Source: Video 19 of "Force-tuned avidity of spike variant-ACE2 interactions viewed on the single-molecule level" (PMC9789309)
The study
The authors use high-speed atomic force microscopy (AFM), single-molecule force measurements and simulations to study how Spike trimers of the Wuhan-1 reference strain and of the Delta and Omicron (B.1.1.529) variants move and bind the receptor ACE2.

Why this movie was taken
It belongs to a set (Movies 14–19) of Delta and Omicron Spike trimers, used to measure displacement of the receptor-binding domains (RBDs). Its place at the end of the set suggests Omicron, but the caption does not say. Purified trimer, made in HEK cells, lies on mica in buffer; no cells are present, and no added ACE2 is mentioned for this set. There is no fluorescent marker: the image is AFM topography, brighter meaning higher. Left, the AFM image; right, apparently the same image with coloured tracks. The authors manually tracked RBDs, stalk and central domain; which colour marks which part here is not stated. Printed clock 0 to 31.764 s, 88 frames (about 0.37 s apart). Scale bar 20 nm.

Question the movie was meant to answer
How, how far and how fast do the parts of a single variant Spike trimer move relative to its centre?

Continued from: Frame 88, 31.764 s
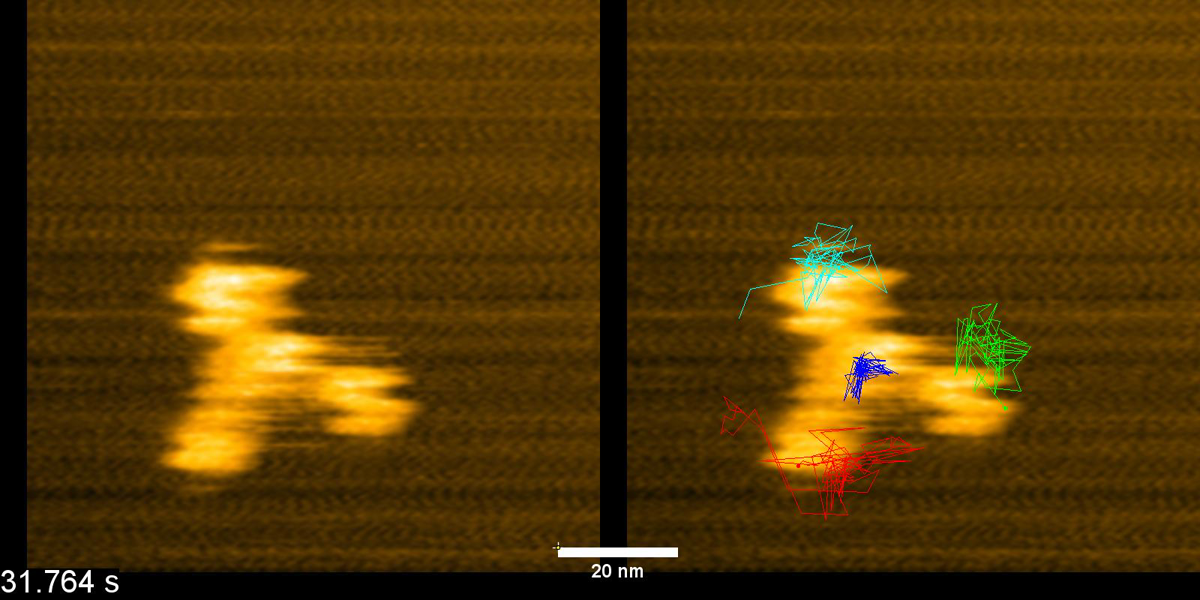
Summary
The Spike trimer joins three S1/S2 protomers around an S2 core, and flexible hinges let its S1 regions and stalk move. Here a single trimer on mica, probably Omicron, stayed splayed as two bulky lobes (called mobile and pivoted) and one narrow lobe around a core. The three lobes are probably the three RBD-bearing S1 arms, with the stalk over the centre, the orientation analysed in comparable work (PMC13528683); a flat-lying stalk as the narrow lobe is not excluded. The mobile lobe swung first, by 1.46 s, and partly reversed by 2.56 s. The pivoted lobe leaned toward it from about 9.5 s and released near 13.5 s. The trimer compacted briefly at 14.6–15.3 s and reopened by about 16 s. The pivoted lobe then bent back by 17.5 s, largely kept that lean despite flickering at its end, and released again after 27.75 s. The narrow lobe made the largest swing at 19.0–19.7 s, stayed folded for about 4 s and returned at 23.7 s. At the end the pivoted and narrow lobes were still bending, with no lasting dissociation. Thermal hinge motion fits best, but mica attachment and tip contact probably shaped it.

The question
Partly. The parts move as lobes that swing, bend, stretch and fold about a comparatively steady centre, and mostly reverse. Bulky-lobe marks usually lay about 17–25 nm from the centre and turned from under 10° to an apparent 75° (bulk nearer 35°, 0–1.46 s). The narrow lobe averaged about 17 nm out, turned 50–60° over two scans (19.0–19.7 s) and its mark about 45° in one (23.4–23.7 s; bulk 25–35°), roughly 17–20 nm of arc, or apparent average speeds near 25–45 nm/s. Typical steps were much smaller: about 2–2.5 nm and 5–7° per scan (medians), or mean apparent speeds near 7–11 nm/s. Real motions could be faster, since each scan takes 0.37 s; published RBD speeds of 31 nm/s (Omicron BA.1) to 48 nm/s (Wuhan-1) used 0.16 s scans (PMC13528683), so the values are not directly comparable. Lobe identity, variant, image realignment, manual marking and tracked panels that repeat an older scan in 12 of 88 frames (first at 14.97 s, including 16.43, 17.89, 19.35 and 24.10 s) limit any RBD-specific value. One molecule cannot give a variant comparison.

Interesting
1. The narrow lobe occupied a folded position for about 4 s, then returned. If it is the third RBD arm, this could be a metastable hinge position that changes how the RBDs are presented, or a temporary mica contact. In other work a mutant held RBD-down stayed closed on mica (PMC13528683), so the surface alone does not force opening, but it may still hold an arm once out. The dwell is clear, its cause uncertain. RBD-specific or stalk-specific Fabs would test identity; varied surfaces and tip forces would test the contact.

2. The pivoted lobe combined leans lasting seconds with end flicker within 0.37 s (17.5, 17.9, 18.3 s), suggesting a fast flexible tip on a slower hinge. Confidence is moderate. Faster line scans, rotated scan directions and trimers with disulfide-locked RBDs could separate the two motions from tip effects.

3. The mobile lobe carried the highest relief from 22.3 s, with brief interruptions (longest noted near 23.4–23.7 s), and still appeared high at 28.8 s. It had also led briefly in earlier scans, such as 17.9 s. It may have tilted off the mica, perhaps exposing its receptor-binding surface. Confidence is low. Height traces across many trimers, with ACE2 or state-specific Fabs added, could test this.

